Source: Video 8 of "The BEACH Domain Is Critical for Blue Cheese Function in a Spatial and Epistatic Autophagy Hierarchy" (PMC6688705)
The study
Bchs is a large BEACH-domain protein, related to human ALFY, that is linked to autophagic clearance of aggregated proteins. The authors study Bchs mutants and ask where Bchs sits relative to autophagic compartments under different autophagy stimuli.

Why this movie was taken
It is one of a live series comparing basal conditions, starvation and huntingtin (Htt) expression. Primary neurons cultured from third-instar larval brains express GFP-Bchs (isoform 1, green) and mCherry-Atg8a (red, marks autophagosomes, treated here as late autophagic compartments) through elav-Gal4. They were transfected with expanded, aggregation-prone Htt 128Q; Htt 15Q is the control in a separate movie. Single panel, single focal plane, deconvolved, about one frame every 10 min; printed clock 0 to 4 h. Scale bar labelled 10, presumably µm.

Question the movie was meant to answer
Where are GFP-Bchs and mCherry-Atg8a in living neurons expressing expanded Htt, how do they relate to each other, and how do they behave over time?

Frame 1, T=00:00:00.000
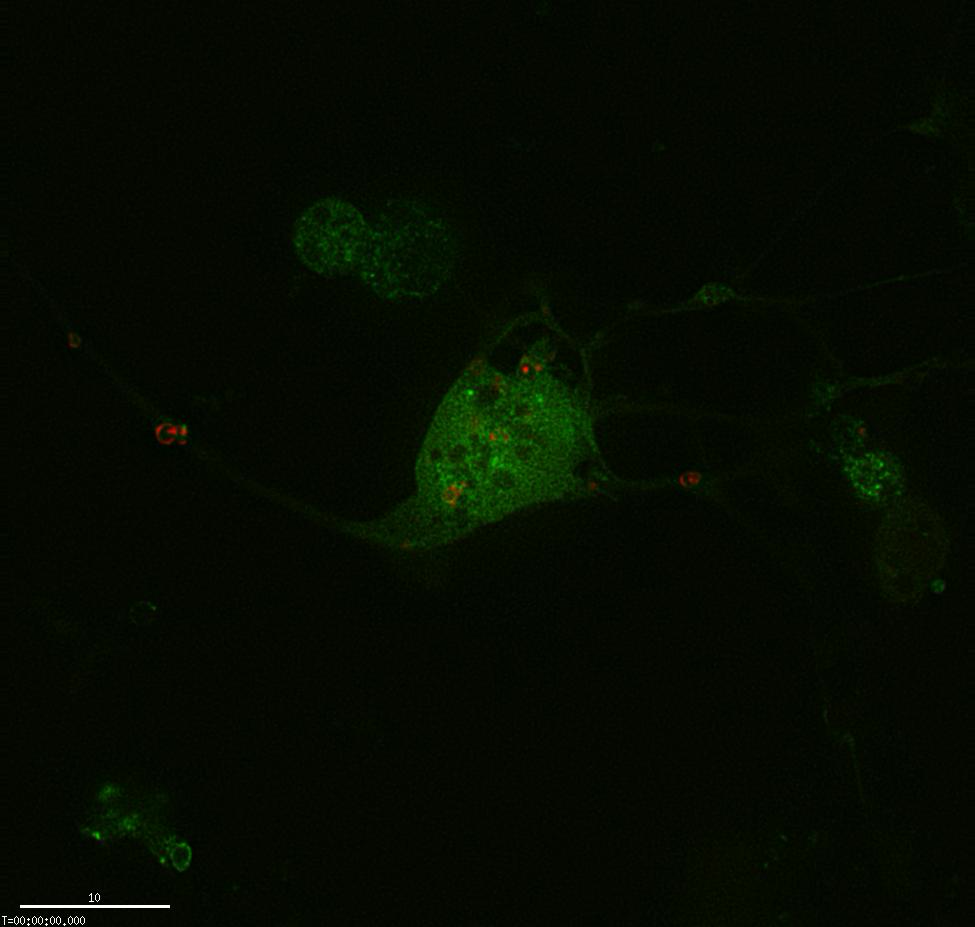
A cultured larval neuron is handling expanded Htt 128Q, which tends to aggregate, through a pathway that wraps cytoplasm in Atg8a-coated membrane and delivers it to lysosomes. In neurons generally, autophagosomes often form in distal neurites and mature as they travel toward the soma. Bchs, like ALFY, is thought to help select aggregated protein for this route, so the movie asks whether it joins Atg8a compartments under an Htt load. Htt itself has no label here, so aggregates cannot be identified directly.

At the start, most GFP-Bchs fills the soma's cytoplasm as a fine-grained pool, with a few brighter puncta, and continues faintly into the neurites. mCherry-Atg8a already marks discrete compartments: small spots and a ring-like cluster in the soma, and rings about 1–2 µm across in neurites on both sides. Their size suggests mature or fused compartments, probably including autolysosomes, since mCherry survives acid. Most bright Bchs puncta lie apart from Atg8a, although some sit close to it, notably around the somatic cluster and beside the largest neurite ring. Round spaces that exclude Bchs are probably vacuoles, mostly without strong Atg8a. Neighbouring rounded cells carry punctate Bchs but little Atg8a. One frame cannot show flux or direction of transport.

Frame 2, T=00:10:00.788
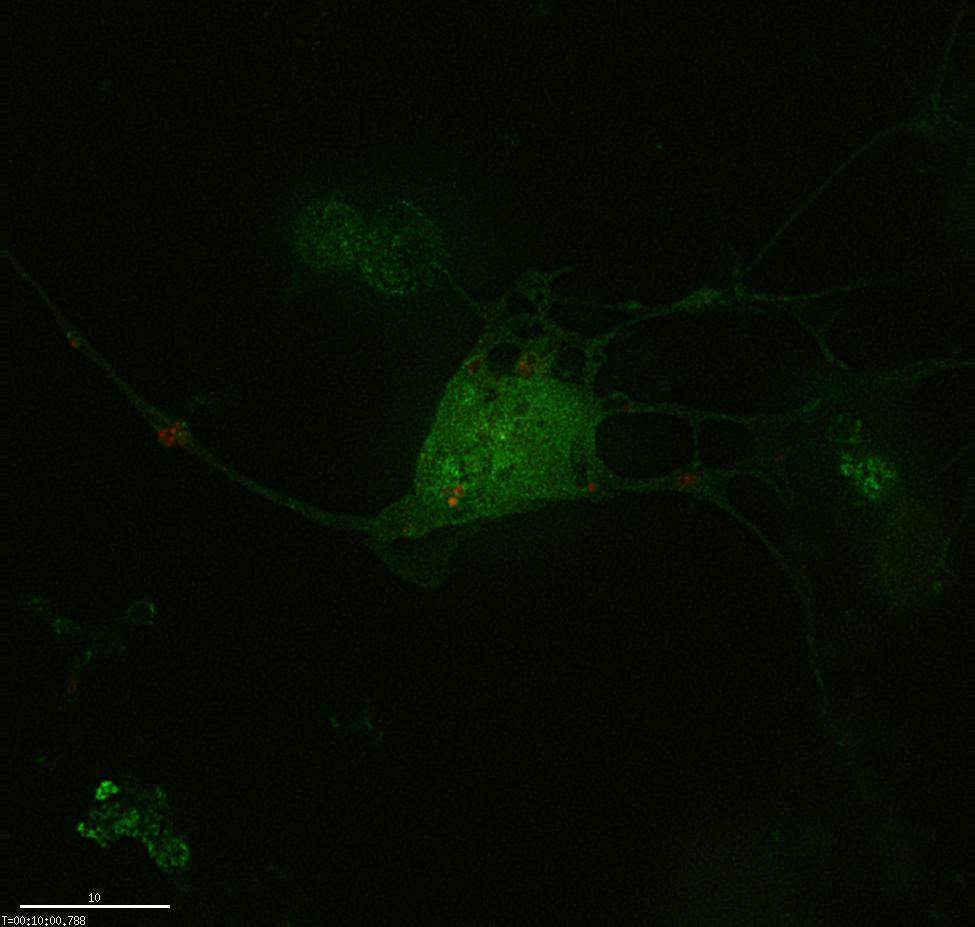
The neuron keeps its large neurite autophagic compartments parked: the Atg8a structures in the neurites on both sides lie almost exactly where they were ten minutes ago. That argues against sustained transport toward the soma, though short excursions between frames would be missed. They may be too large to move easily, or held at the neurite swellings.

In the soma, the ring-like Atg8a cluster is now two compact spots, one overlapping GFP-Bchs more clearly than before. Bchs may have joined that compartment, but a different optical section through it could look the same. The focus has probably shifted toward the substrate, because thin neurites and flat, Bchs-containing cell margins have come into view. So the neurite rings that now look filled, and the central somatic Atg8a spots that have gone, cannot be taken as maturation or clearance. Most Bchs remains diffuse. Some larger spaces at the soma's edge, bordered by thin strands, may be gaps between processes rather than vacuoles.

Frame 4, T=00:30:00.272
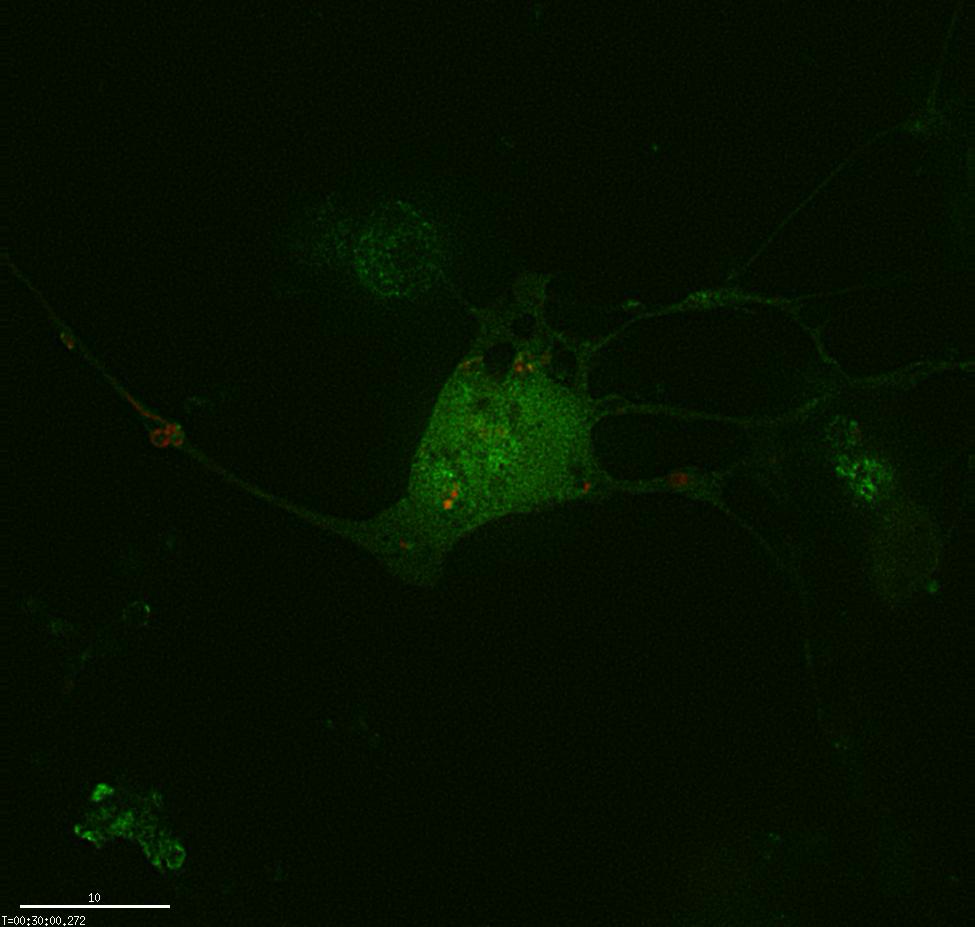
The neuron still holds its large autophagic compartments in place, but the one in the long single neurite now carries an Atg8a-positive extension about 3 µm long, pointing away from the soma. A faint trace preceded it ten minutes ago. It could be a membrane tubule drawn from the compartment, as in lysosome reformation elsewhere, or a row of small autophagosomes docking; the sampling cannot separate these. The body of that compartment again resolves into adjoining rings, so its filled look was probably a focus effect, as suspected. The rings carry little Bchs, but a Bchs punctum has stayed against their edge in every frame so far.

In the soma, the compact Atg8a pair persists, and its Bchs overlap has now lasted twenty minutes. That favours a stable association over a passing contact, though not proof of shared membrane. Between the apical vacuoles, a small Atg8a spot also carries Bchs, beside a brighter one. Faint central Atg8a spots are back, which weakens any case for clearance. Most Bchs stays diffuse.

The slit beside the basal lobe has closed and a thin bridge between neurites is no longer visible, through either cytoplasmic remodelling or focus.

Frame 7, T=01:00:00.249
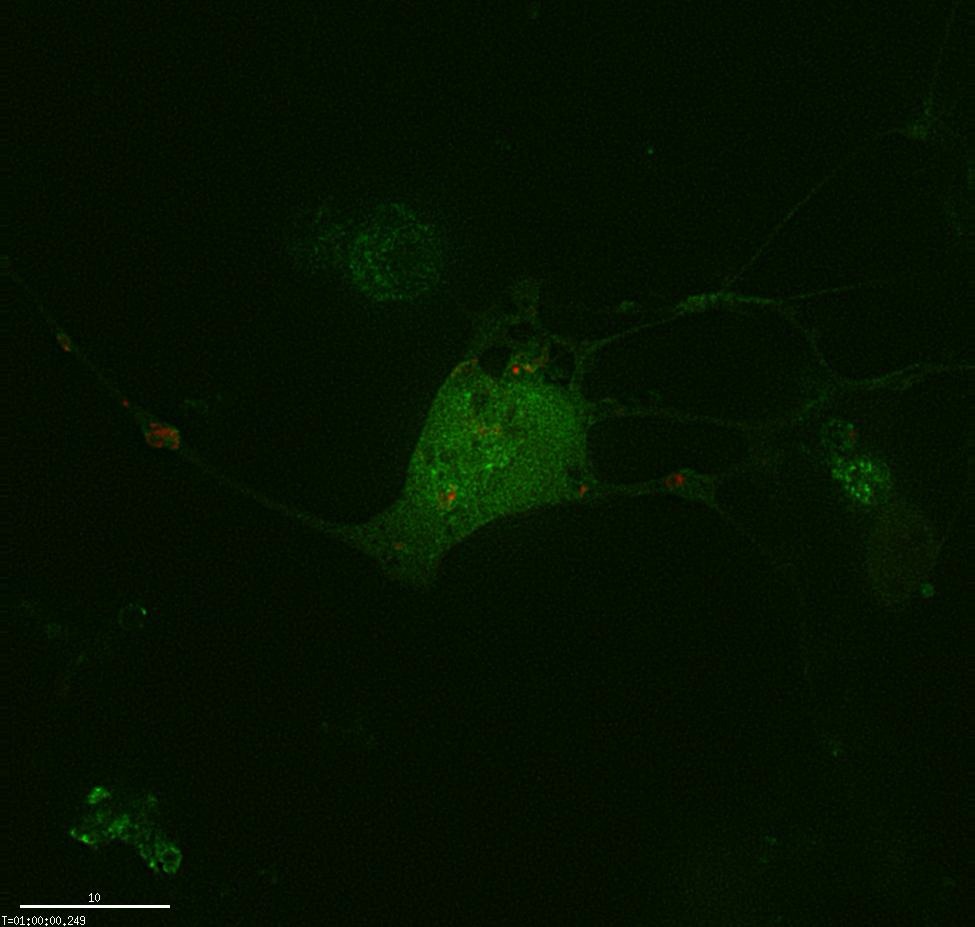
The neuron is remodelling its autophagic compartments where they sit rather than delivering them to the soma. In the long neurite, the Atg8a extension grows outward to about 4 µm by 0:40 and shortens to a brighter 2 µm rod by 0:50. At 1:00 a separate Atg8a spot lies where the rod's tip had been, about 3.5 µm from the parent's centre. This order favours a membrane tubule whose tip was severed, as dynamin does during autolysosome reformation in worm neurons (PMC10002637), over docking autophagosomes, but any scission fell between frames. The other neurite's compartment stays put. So does a smaller one roughly 9 µm farther out along the long neurite, which has carried mixed Bchs and Atg8a signal since the start.

In the soma, the Bchs-positive spot of the basal pair loses both signals by 0:40, perhaps leaving the plane. A ring-like Atg8a structure with one bright spot remains, bordered by Bchs grains, so that overlap did not last in view. Between the apical vacuoles, a bright, Bchs-poor Atg8a spot keeps its smaller mixed neighbour. Bchs remains mostly diffuse, with no wholesale recruitment to Atg8a compartments.

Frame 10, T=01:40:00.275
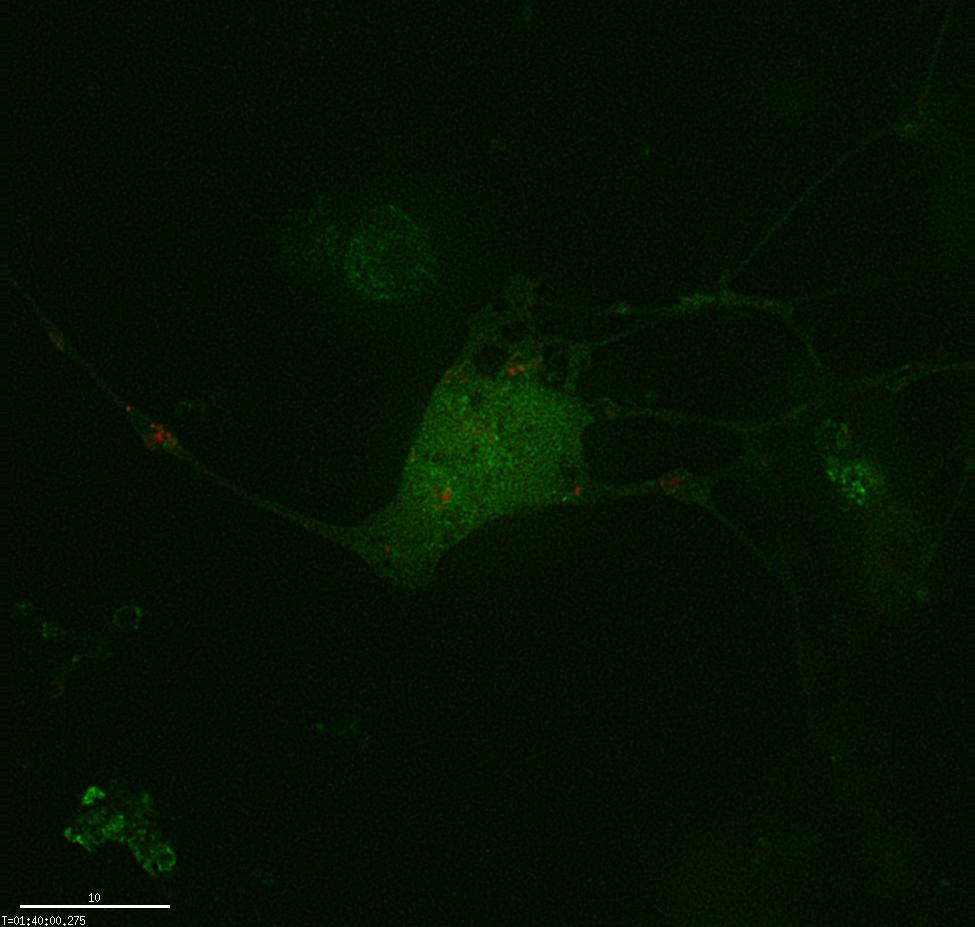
The neuron keeps its autophagic compartments at the same stations while their membranes rearrange locally, so after 100 minutes there is still no sign of the large ones being delivered to the soma. In the long neurite, the Atg8a compartment now resolves into a cluster of spots. Its satellite has drawn about 0.9 µm back toward it, to about 2.6 µm between centres, but has not been recaptured. The opposite neurite's ring flattened and dimmed between 1:10 and 1:30. The changes in both large compartments could reflect partial fragmentation or a different section through the same organelles.

Bchs meets Atg8a only locally. The small apical Atg8a spot keeps its Bchs signal, and a further Bchs punctum touched that pair at 1:30 but was no longer distinct ten minutes later. Another punctum borders the Atg8a spot at the neurite base in both frames. So at least one lasting association sits alongside briefer, peripheral contacts.

Somatic Bchs looks smoother, with weaker puncta and small vacuoles. Focus and bleaching probably contribute, so this is not evidence of dispersal alone.

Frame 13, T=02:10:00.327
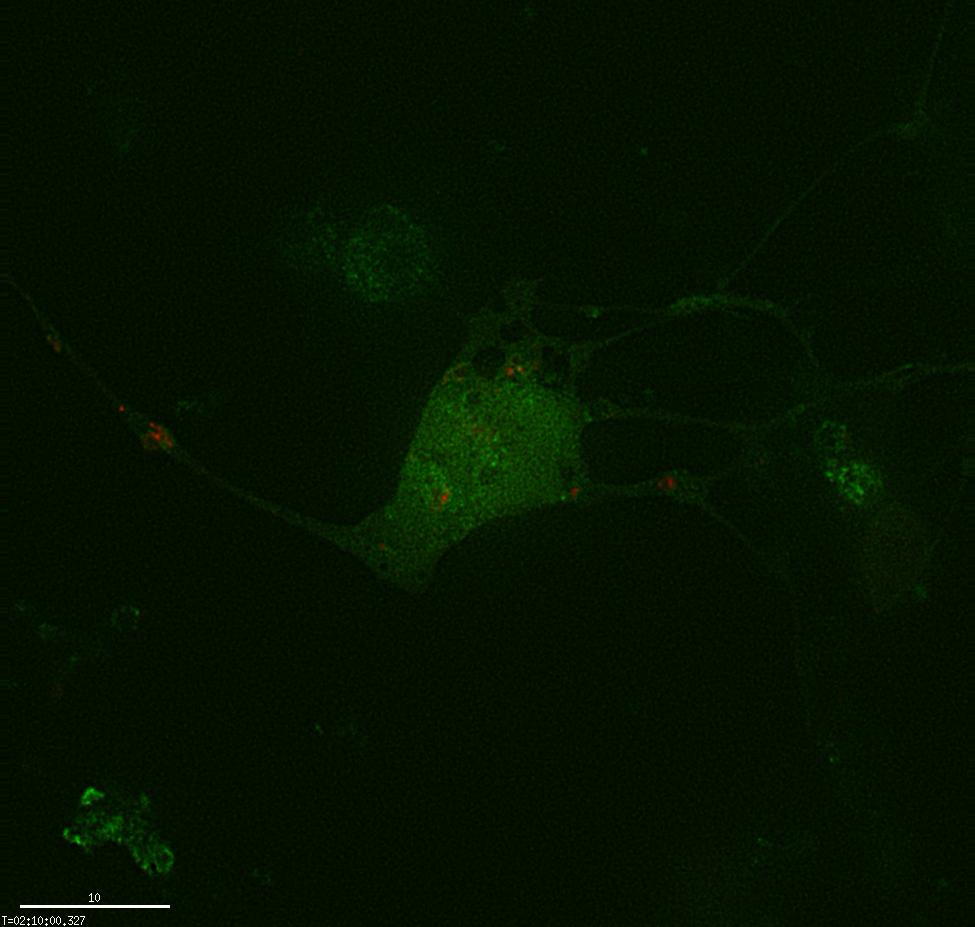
The neuron is still reshaping its autophagic compartments without delivering them: after 130 minutes none of the large ones has reached the soma. In the long neurite, the Atg8a satellite moves slightly out again, from about 2.6 to 3.1 µm from its parent's centre. It is now a durable separate body that shifts back and forth, whether a pinched-off fragment or a tethered autophagosome. The opposite neurite's compartment has become a compact, brighter spot by 2:10, so its earlier dimming was not clearance.

The clearest movement belongs to Bchs without Atg8a. On a thin strand above the soma, a Bchs-rich patch that had kept its place since 0:10 travels about 2.6 µm toward the soma between 1:40 and 2:00, then turns back by nearly 1 µm at 2:10. It may be a travelling varicosity or Bchs-bearing membrane.

Most Bchs remains diffuse. One punctum borders the neurite-base spot in most frames since 1:30, which favours a lasting or repeatedly renewed contact. The small apical Atg8a spot stays Bchs-positive, and small overlaps appear at the basal cluster, but single-plane proximity does not prove recruitment. Bchs puncta near the soma's base are partly distinct again, so focus contributed to the earlier smoothing.

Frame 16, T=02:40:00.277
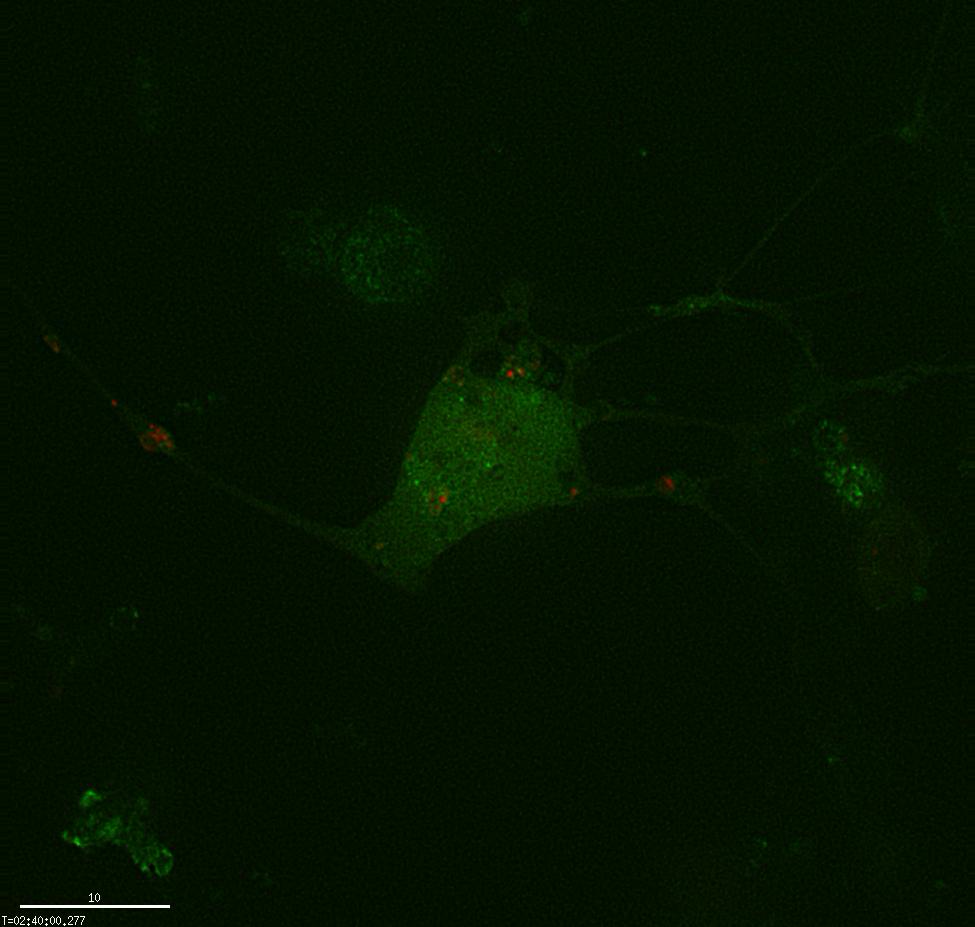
The neuron still holds its large autophagic compartments at their stations, while the Bchs-rich patch reverses along its thin strand. This Atg8a-negative patch stays nearly put from 2:10 to 2:20, advances about 1.5 µm away from the soma by 2:30, and a further 2.5 µm by 2:40, when it appears to have joined the swelling at the branch point. Having moved toward the soma earlier, it travels in both directions, as a motor-borne load or a shifting varicosity might. Its net speed while moving, about 0.2 µm/min, is far below typical motor-driven runs, but runs and pauses between frames would be missed.

In the long neurite, the Atg8a satellite moves about 0.7 µm outward between 2:20 and 2:40, ending about 3.9 µm from its parent's centre, so it is still not being recaptured.

At the neurite base, the Bchs punctum is absent at 2:20, back at 2:30 and indistinct at 2:40, so the contact is intermittent in this plane. The somatic Atg8a clusters persist with Bchs grains at their edges, and the small apical spot still carries both signals, while the brightest Bchs puncta sit apart, again arguing against bulk recruitment.

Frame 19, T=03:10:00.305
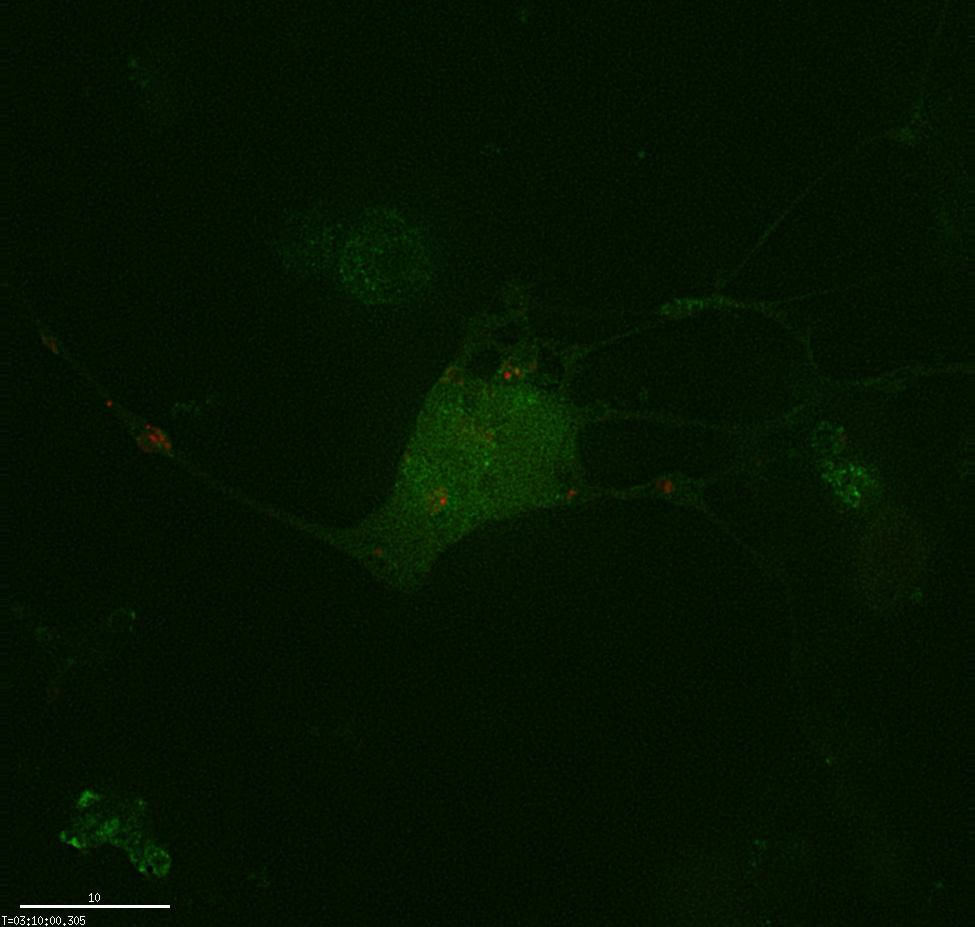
The neuron maintains a nearly stationary set of autophagic compartments: after 190 minutes none of the large ones has reached the soma. The long neurite's satellite stays about 4 µm from its parent's centre, barely changed in half an hour, so the outward shift noted earlier is not continuing as transport. The opposite neurite's Atg8a compartment only fluctuates in outline, within what membrane rearrangement or focus could produce.

Bchs contacts differ by compartment. Beside the brightest apical Atg8a spot, which carries little Bchs itself, a smaller spot keeps mixed Bchs and Atg8a signal throughout, favouring lasting close proximity. The basal-lobe spot's mixed signal weakens step by step and is lowest at 3:10, within the range over which it has fluctuated before. Bright Bchs puncta at the soma's flank also fade without visible Atg8a gain, whether dispersing or leaving the plane. Most Bchs therefore remains cytoplasmic.

On the upper process, the Bchs patch's soma-facing end draws about 1 µm closer to the branch, supporting its merger with that swelling.

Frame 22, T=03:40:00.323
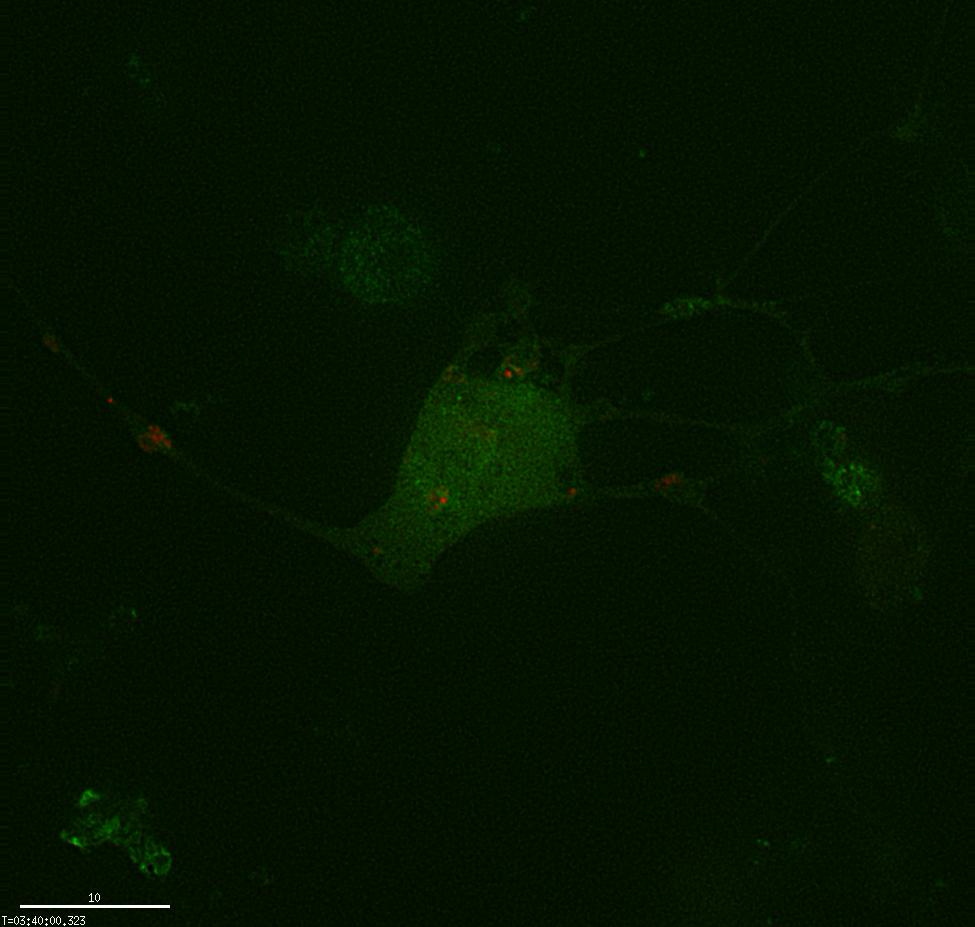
The neuron is still holding its autophagic compartments in place: after 220 minutes no large one has reached the soma. The long neurite's Atg8a satellite remains about 4 µm from its parent's centre, so a stably held separate body fits better than one in transit. The opposite neurite's compartment goes from a compact spot to an elongated, dimmer patch by 3:30 and stays so at 3:40. It has now alternated between these forms, which suggests reversible reshaping or tilting through the plane rather than stepwise degradation.

In the soma, the ring-like Atg8a cluster keeps its bright spot. At the apical vacuoles, the brightest spot persists beside a faint curved Atg8a outline, and its smaller neighbour, though paler, still carries Bchs at nearly twice the local level. It has now been double-positive for more than three hours, which fits a lasting association at that one compartment.

Somatic Bchs puncta grow fewer and fainter without matching Atg8a gain. The whole Bchs pool has been dimming slowly, so bleaching and focus probably contribute. The merged Bchs patch at the upper branch stays put.

